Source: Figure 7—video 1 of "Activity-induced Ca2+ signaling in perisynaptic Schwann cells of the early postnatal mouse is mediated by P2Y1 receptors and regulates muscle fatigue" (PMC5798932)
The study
The authors use diaphragm muscle dissected from early postnatal mice, with its phrenic nerve, to ask what the purinergic receptor P2Y1 and calcium signals in the Schwann cells at the neuromuscular junction do for muscle function. They compare wild-type mice with P2ry1 mutants, which lack this receptor.

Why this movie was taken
It belongs to a test of altered extracellular potassium. Four panels show postnatal day 7 diaphragm at 4X (green label), apparently in brightfield, with no fluorescent marker. Top row: P2ry1 wild type; bottom row: P2ry1 mutant. Left column: phrenic nerve stimulation in normal 5 mM potassium; right column: the second of two stimulations after changing to 10 mM potassium. Each stimulation lasts 45 s at 40 Hz by the caption (the related figure legend says 60 Hz), with 30 min rests between. The orange clock runs from 0.03 to 59.79, presumably seconds; stimulus onset is not marked. No scale bar is visible.

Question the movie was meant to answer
How does the muscle in each panel move during and after nerve stimulation, and does this differ with genotype or potassium level?

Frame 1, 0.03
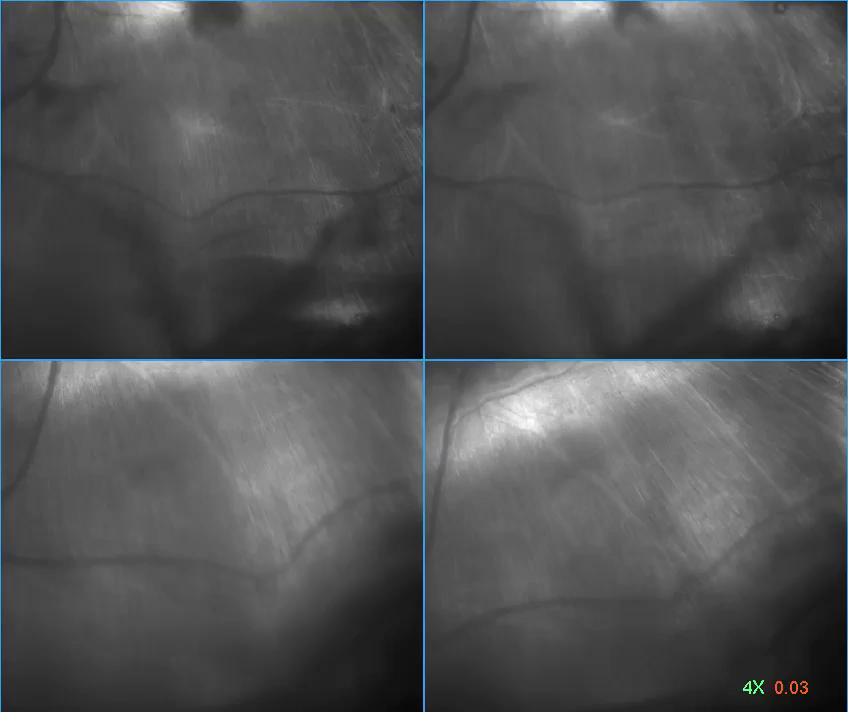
The system is a sheet of week-old mouse diaphragm still attached to its phrenic nerve. Its muscle fibres appear as fine, fanning parallel streaks, and a dark strand crosses them at a steep angle in every panel, probably an intramuscular nerve branch or a blood vessel. Normally, each nerve impulse releases acetylcholine, which depolarises the fibre. The resulting action potential releases calcium from the sarcoplasmic reticulum, and at 40 Hz or more the twitches should fuse into a sustained shortening. The terminals also release ATP, and its breakdown product ADP activates P2Y1 on the Schwann cells capping each junction, raising their calcium; neither cell type can be resolved here. Each action potential also lets potassium out of the fibre. If it accumulates, fibres stay depolarised, sodium channels inactivate and contraction may fail, so doubling bath potassium tests how well the tissue copes with and without P2Y1.

The muscle is probably at rest: fibre streaks and strands look sharp enough to suggest no fast movement, though one frame cannot exclude a held contraction. Similar landmarks within each row suggest the same preparation before and after the potassium change, so its altered position, clearest in the mutant, is no evidence of contraction yet. These strands and streaks give each muscle its own baseline for later movement.

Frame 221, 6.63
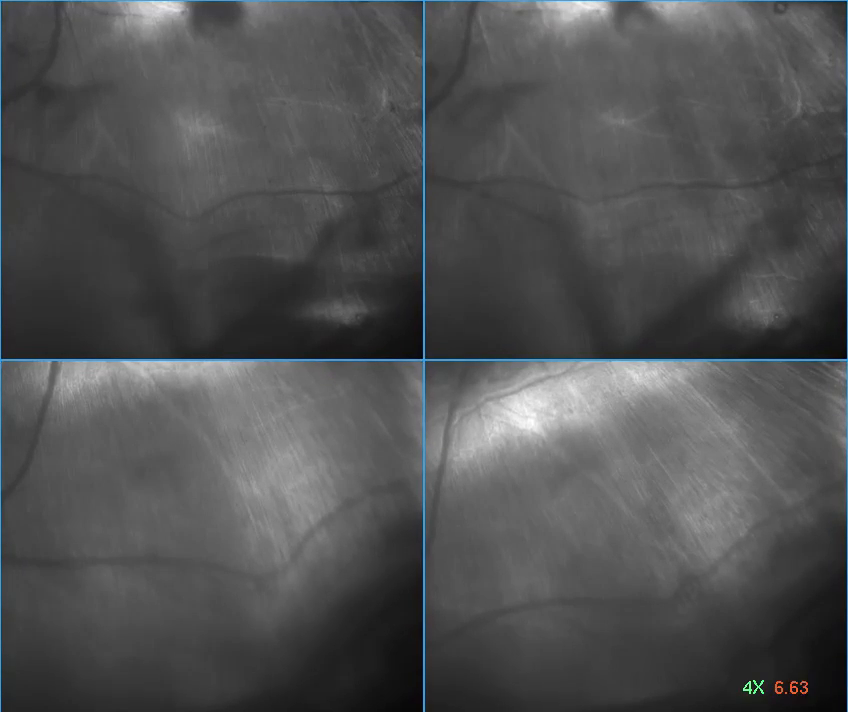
All four muscles stay mechanically quiet for these first 6.6 s: fibre streaks and dark strands hold their positions in both genotypes and both potassium levels. This supports the resting baseline proposed earlier, since a tetanus held this long would probably show some creep or sag, and stimulation has probably not begun.

The stillness is informative at 10 mM potassium. Doubling external potassium moves its equilibrium potential by about 18 mV, so fibres should rest somewhat depolarised. In other skeletal muscle, sustained contracture needs considerably more potassium than this. Consistent with that, neither the wild-type nor the mutant sheet visibly shortens or shows spontaneous movement, although very brief twitches could be missed. Any potassium effect may still be hidden in sodium-channel availability, which only repeated firing would expose. Quiet muscle therefore says nothing yet about whether P2Y1 matters.

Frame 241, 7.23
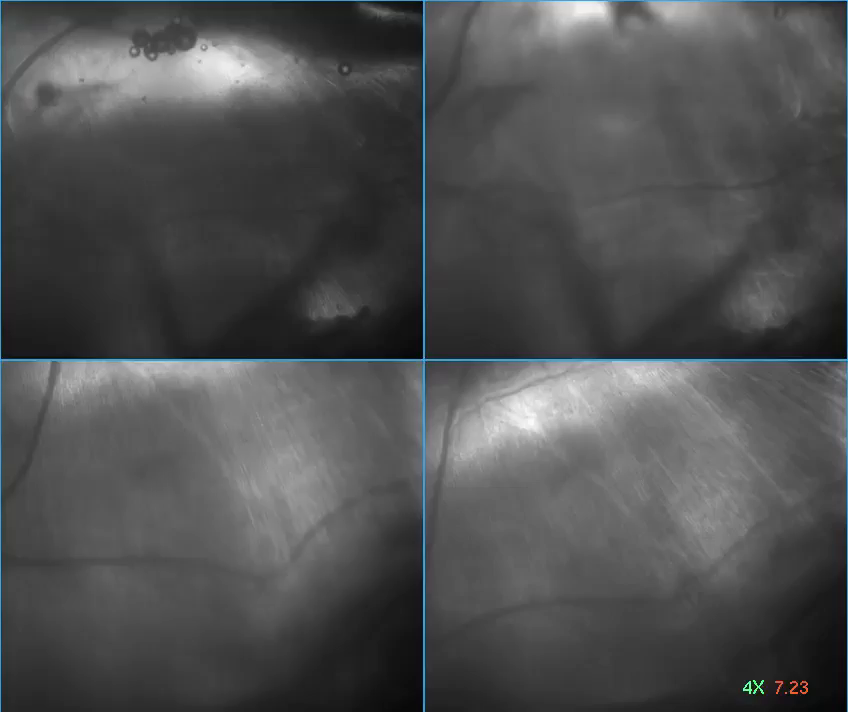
The wild-type muscle in 5 mM potassium has gone into forceful contraction, so phrenic stimulation has probably begun there. Its sheet is still at rest at 6.99; by 7.11 it has covered about half of its early shortening along the fibres and by 7.23 nearly nine tenths, drawing tissue inward and bringing a bright area and bubbles into view beyond it. The fibre streaks and crossing strand fade, probably because shortening fibres thicken and lift the sheet out of focus. Continued shortening without a return between impulses is what fusing twitches should produce. This supports the earlier reading of rest.

The wild-type muscle in 10 mM potassium is just starting to move: its streaks and strand blur by 7.23, with little displacement so far. Neuromuscular transmission takes milliseconds, so this lag more likely reflects alignment of separate recordings than slowed transmission. Both mutant sheets keep their landmarks in place; their slight softening could be compression or the first trace of movement. Without marked stimulus onsets, that stillness is not evidence of failed contraction.

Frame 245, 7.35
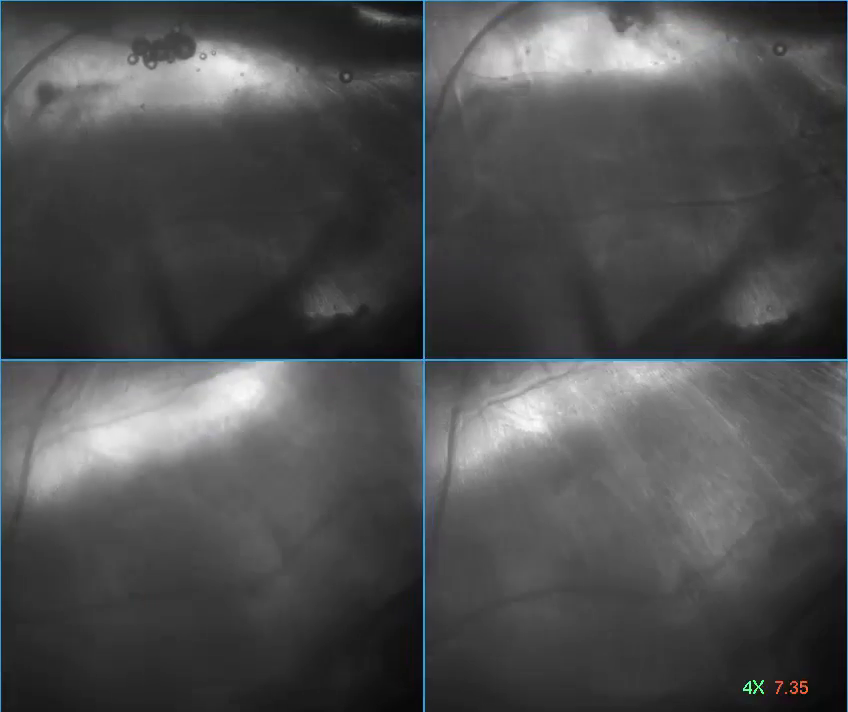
All three remaining muscles are now driven into contraction, so nerve-to-muscle transmission starts without P2Y1, at 10 mM potassium, and even with both together. Within 0.12 s the mutant sheet in 5 mM potassium pulls inward along its fibres, bringing bright tissue and a thin branch into view while its streaks and crossing strand fade. The wild-type sheet in 10 mM makes most of its shortening, exposing a similar bright zone and bubbles. Enough of its sodium channels must therefore remain available to fire at least the first action potentials.

The mutant in 10 mM contracts in the same 0.12 s, but weakly: its margin edges inward while its lower strand shifts the opposite way, toward that margin, so the tissue between them shortens. Its streaks stay in view and the far side of the sheet hardly moves, so perhaps only part of the muscle is active. The wild-type sheet in 5 mM gains only a little more shortening.

Schwann-cell P2Y1 signalling, which elsewhere develops over seconds, would probably matter later, in how well contraction is sustained; these onsets do not test it.

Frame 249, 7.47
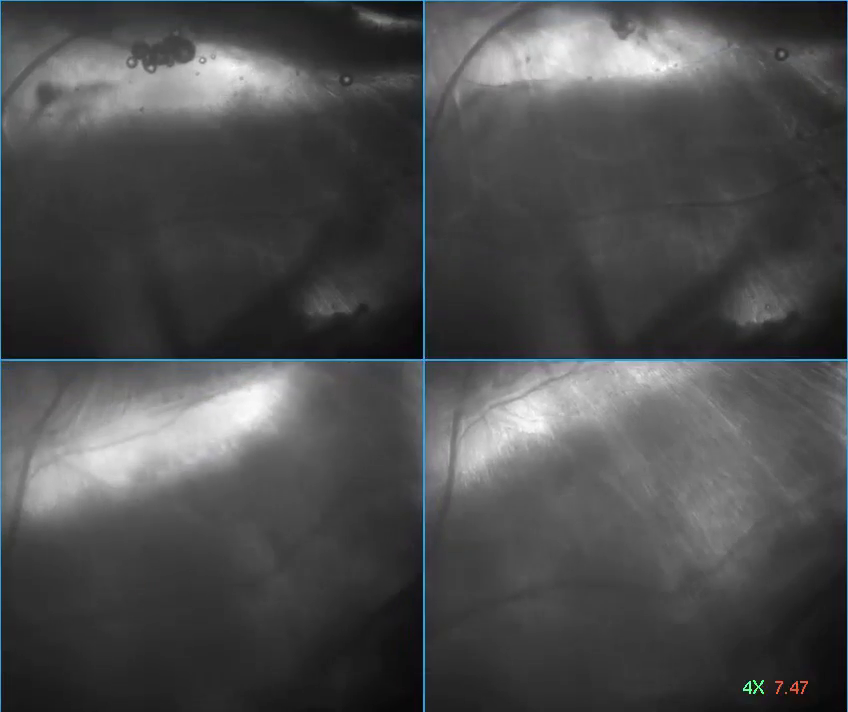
The mutant muscle in 5 mM potassium is still rising into tetanus. Its sheet edge draws further inward along the fibres, and the thin branch in the tissue beyond it comes into clearer view. This step is about a quarter of the one before it, as expected when cross-bridge force approaches a plateau and is balanced by the passive tension of the tissue being pulled. Without P2Y1, then, the muscle still reaches strong, apparently fused shortening.

Both wild-type sheets add only a little shortening, and the one in 10 mM mainly regains sharpness in its edge and fibre streaks, so its fast phase is probably over. Slow calcium reuptake in immature fibres probably helps the twitches fuse.

The mutant in 10 mM completes its own rise, and it is small. At its most mobile stretch its margin has moved inward by roughly a sixth of the distance seen in 5 mM, while its strand is drawn toward the margin. Its early timing shows that the nerve was stimulated and some fibres fired. Too few fibres may be excitable, or each may release too little calcium; an ineffective stimulus to part of the nerve would look the same.

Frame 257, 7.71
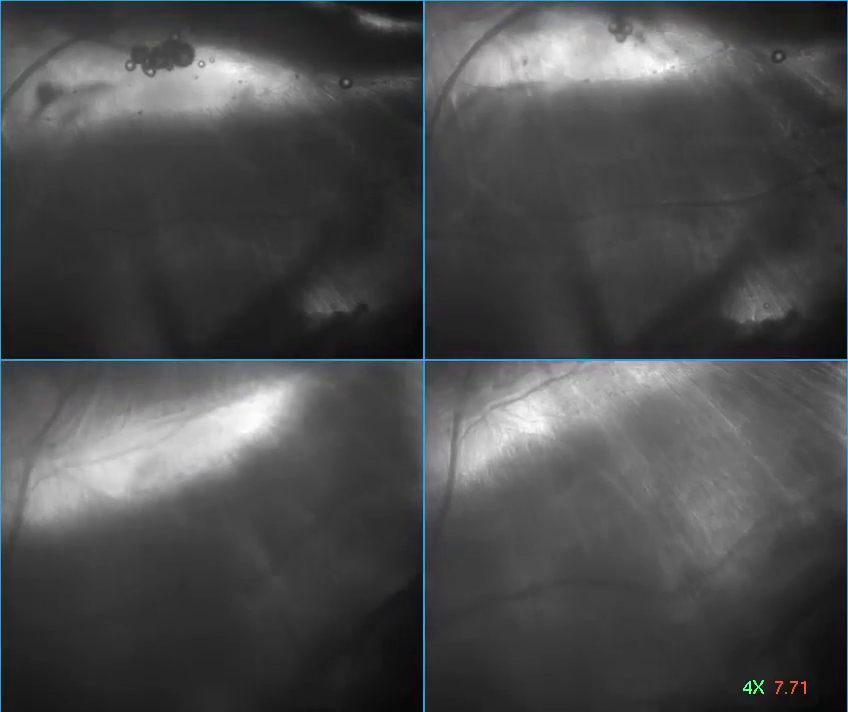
The mutant muscle in 5 mM potassium is still shortening, but only at a creep. Its sheet edge moves a little further inward in small steps, and the thin branch beyond shifts the same way and loses contrast, so the neighbouring tissue is being dragged along. Calcium has probably nearly saturated troponin by now. The slow residual movement would then come from cross-bridges taking up slack and from viscoelastic yielding of the stretched tissue, rather than from newly recruited fibres, though late recruitment cannot be excluded.

Both wild-type sheets hold their shortening with only minor shifts. In 10 mM potassium both the margin and the crossing strand have moved only about two thirds as far as in 5 mM, so this tetanus is strong but perhaps already submaximal; displacement is not force, and the starting positions differ. The mutant in 10 mM holds its small contraction, margin inward and strand drawn toward it, without adding to it. Some fibres are therefore sustaining activity there, and continued stimulation recruits no more.

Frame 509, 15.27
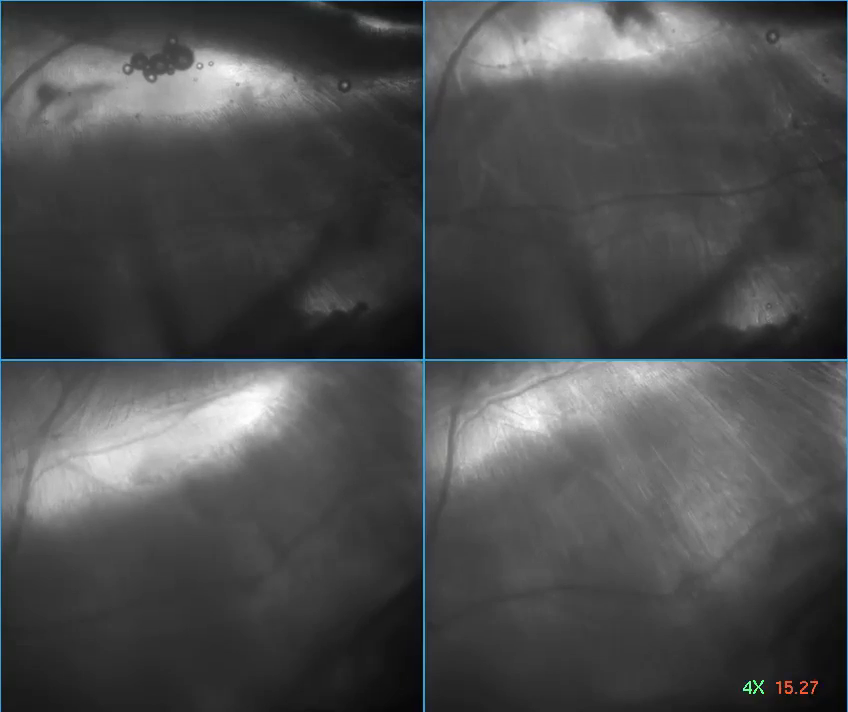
Both muscles in 10 mM potassium are losing their tetanus while stimulation probably continues. The wild-type edge steadily slides back, giving up more than a quarter of its shortening, and its crossing strand returns further. From about 9 s that sheet also flutters: margin, strand and fibres jump by small amounts between successive frames, where both 5 mM sheets stay smooth. Twitches are probably no longer fully fused, as if some impulses now fail in some fibres. Several hundred impulses should have loaded potassium into the transverse tubules on top of the raised bath level. In adult mouse limb muscle, tetanic force collapses over a narrow range near 9–12 mM (PMC10615939), so sodium-channel inactivation is a likely cause, though failing acetylcholine release could look the same.

The mutant in 10 mM fades soonest. Its small contraction starts to give way before 8 s, and its fibre streaks have recovered over half of their displacement by 15.27, though its strand less.

In 5 mM, shortening peaks late, near 9 s in the mutant and 10.5 s in the wild type, then begins a slow retreat. The mutant gives back slightly more, but this is one preparation.

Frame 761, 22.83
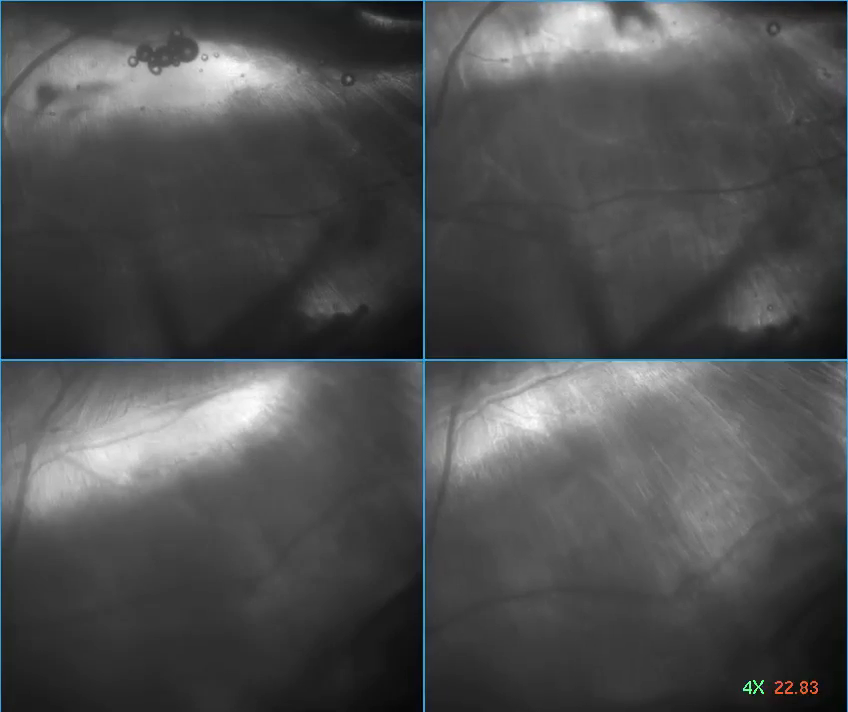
Wild-type muscle in 10 mM potassium now contracts unsteadily as well as weakly. Its flutter is near its strongest, margin and strand jumping from frame to frame, while its edge slides back to roughly half of peak shortening and its strand further still. Neighbouring landmarks often jump in opposite directions, so parts of the sheet are pulling against each other rather than the whole field shaking. After roughly 600–900 impulses, motor units or fibres are probably dropping out and recovering out of step. Intermittent action-potential failure in depolarised fibres would do this; so would intermittent failure of transmission at the junction, and the movie cannot separate them.

Both 5 mM sheets stay smooth and lose only about a twentieth of their peak shortening, with no abrupt release. That gradual course fits slow fatigue during stimulation, and the similar loss weakens the hint of poorer endurance without P2Y1.

The mutant in 10 mM, whose contraction was small to begin with, slips a little further toward its resting position. Little active shortening is left there to fail.

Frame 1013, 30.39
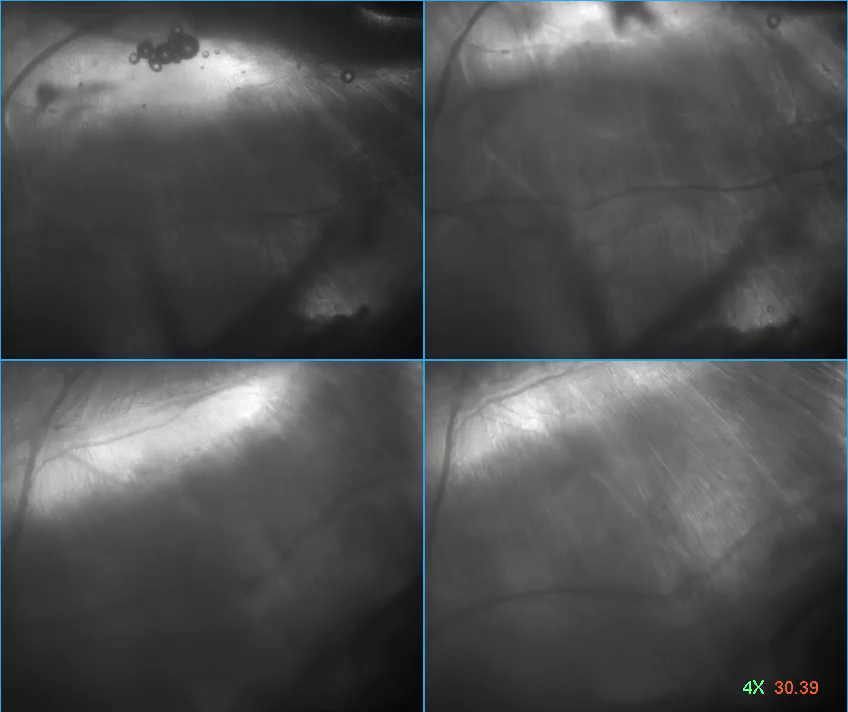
The muscles remain in tetanic fade, about 23 s after the visible onsets, so the 45 s train is probably still running. Wild-type muscle in 10 mM potassium still loses most, its flickering edge sliding back to a little under half of peak shortening. Both 5 mM sheets slip only slightly and by similar amounts, each keeping over four fifths of its shortening while streaks and the crossing strand faintly return. Slow fade would fit sodium–potassium pumping and potassium clearance partly offsetting the load from firing, though this movie cannot measure ions.

Schwann-cell calcium has had time to matter. In the study's recording from P2Y1-intact muscle, terminal Schwann cells brighten within about two seconds of the contraction shown beside them. Yet the 5 mM sheets show no convincing genotype difference, so any benefit of P2Y1 is not evident when potassium starts low.

The mutant in 10 mM creeps a little closer to rest, its fibre streaks now keeping only about a quarter of their initial shift. That continuing slow return fits a weak contraction fading away rather than a muscle that was never driven.

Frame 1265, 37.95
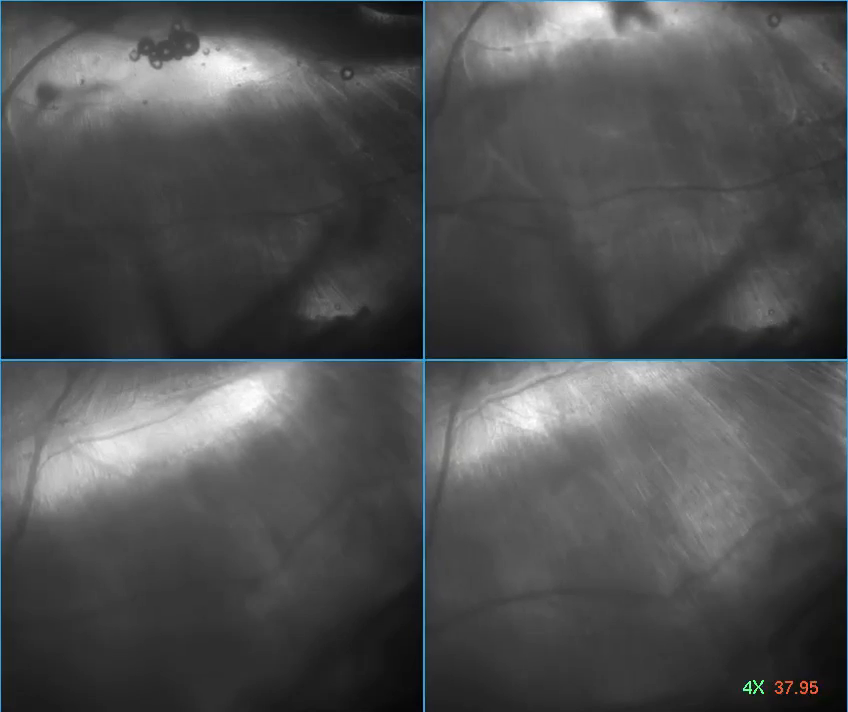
All four muscles are still under drive, about 31 s after shortening began and some 14 s before a 45 s train should end. Both 5 mM sheets let their edges slide slightly outward along the fibres. In the mutant, the thin branch beyond the edge moves back with it, as expected if passive tension in the neighbouring tissue re-extends the muscle while active force declines. The wild-type sheet in 10 mM has nearly stopped losing shortening but still flutters from frame to frame, so its level may be a balance between fibres failing and fibres recovering rather than a steady fused contraction.

After roughly 1,200–1,900 impulses, the continued shortening implies that many fibres in 5 mM still receive effective transmission and fire, with or without P2Y1. The small, gradual loss could reflect fewer active fibres or weaker force per fibre; brightfield cannot tell these apart. The mutant in 10 mM changes little, holding a small remnant of its early displacement: either a few fibres still pull, or the tissue is slow to recoil.

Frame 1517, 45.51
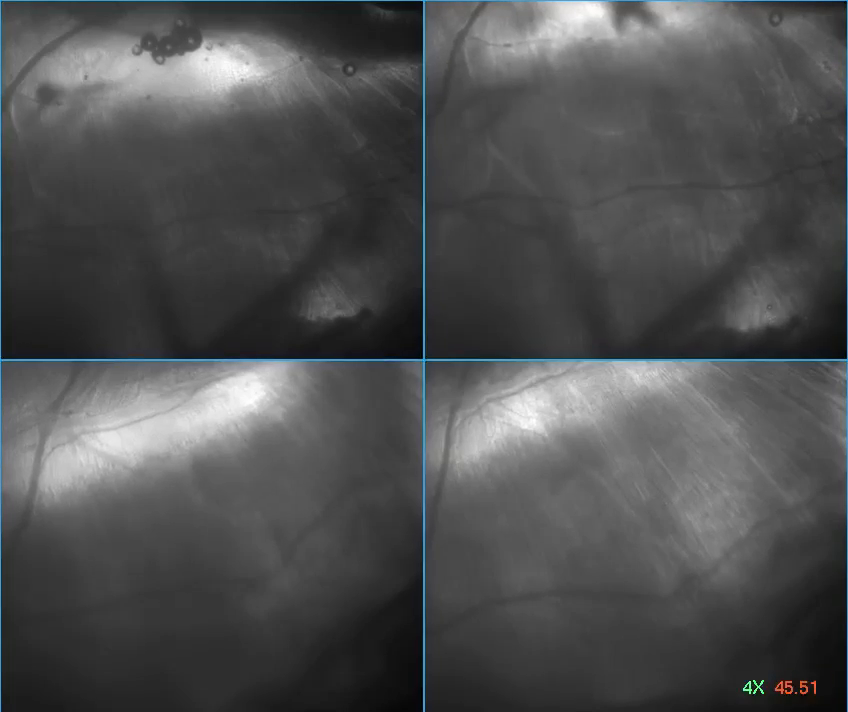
The two sheets in 5 mM potassium keep losing tetanic shortening, with no sudden release about 38 s after onset, so the nerve is probably still being stimulated. In the mutant, the edge slides slightly outward along much of its length and the crossing strand grows clearer as the sheet thins or returns toward focus. This broad retreat suggests that force loss is spread over many fibres rather than confined to one group of motor units. The wild-type sheet in 5 mM does much the same, and each still keeps about three quarters of its peak shortening, so fade at normal potassium shows no obvious dependence on P2Y1.

In 10 mM, the wild-type edge slips slightly and keeps about two fifths of its peak. Its flutter continues but is weaker than before, as expected if fewer fibres are still pulling or their contractions are smaller; passive stiffness could also help hold the sheet. The mutant in 10 mM creeps slightly closer to rest. By displacement, very little of its early contraction remains.

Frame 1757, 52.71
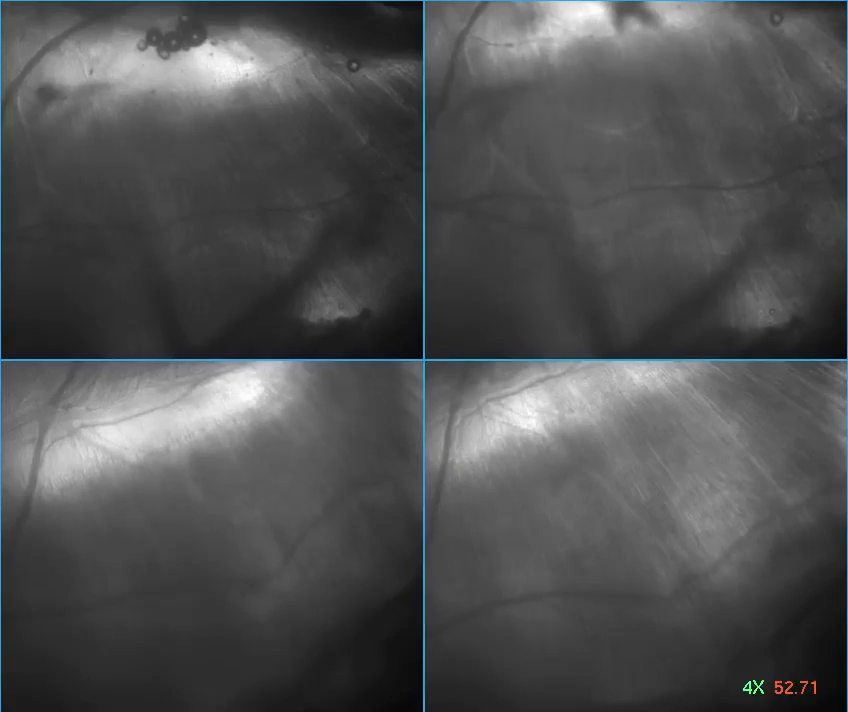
The two muscles in 5 mM potassium keep about 70–75% of their shortening, so their fibres are probably still being driven even though a 45 s train should be ending about now. None of the sheets releases abruptly by 52.71, about 45.5 s after the visible onsets. The train may run slightly longer by this clock, or relaxation may be only starting. Calcium reuptake, even if slow at this age, should let a released sheet re-extend within about a second.

In 5 mM potassium, slow fade continues in both genotypes. The wild-type edge creeps outward, the attached bubbles shift the same way and its crossing strand becomes clearer, while the mutant edge retreats by a similarly small amount. This gives no sign that losing P2Y1 hastens fatigue at normal potassium.

In 10 mM, the wild-type sheet no longer loses much, but it keeps under two fifths of its peak shortening at the margin and still flutters, so some of its fibres are active. The mutant's fibre streaks stay less than a fifth of their early shift away from rest.

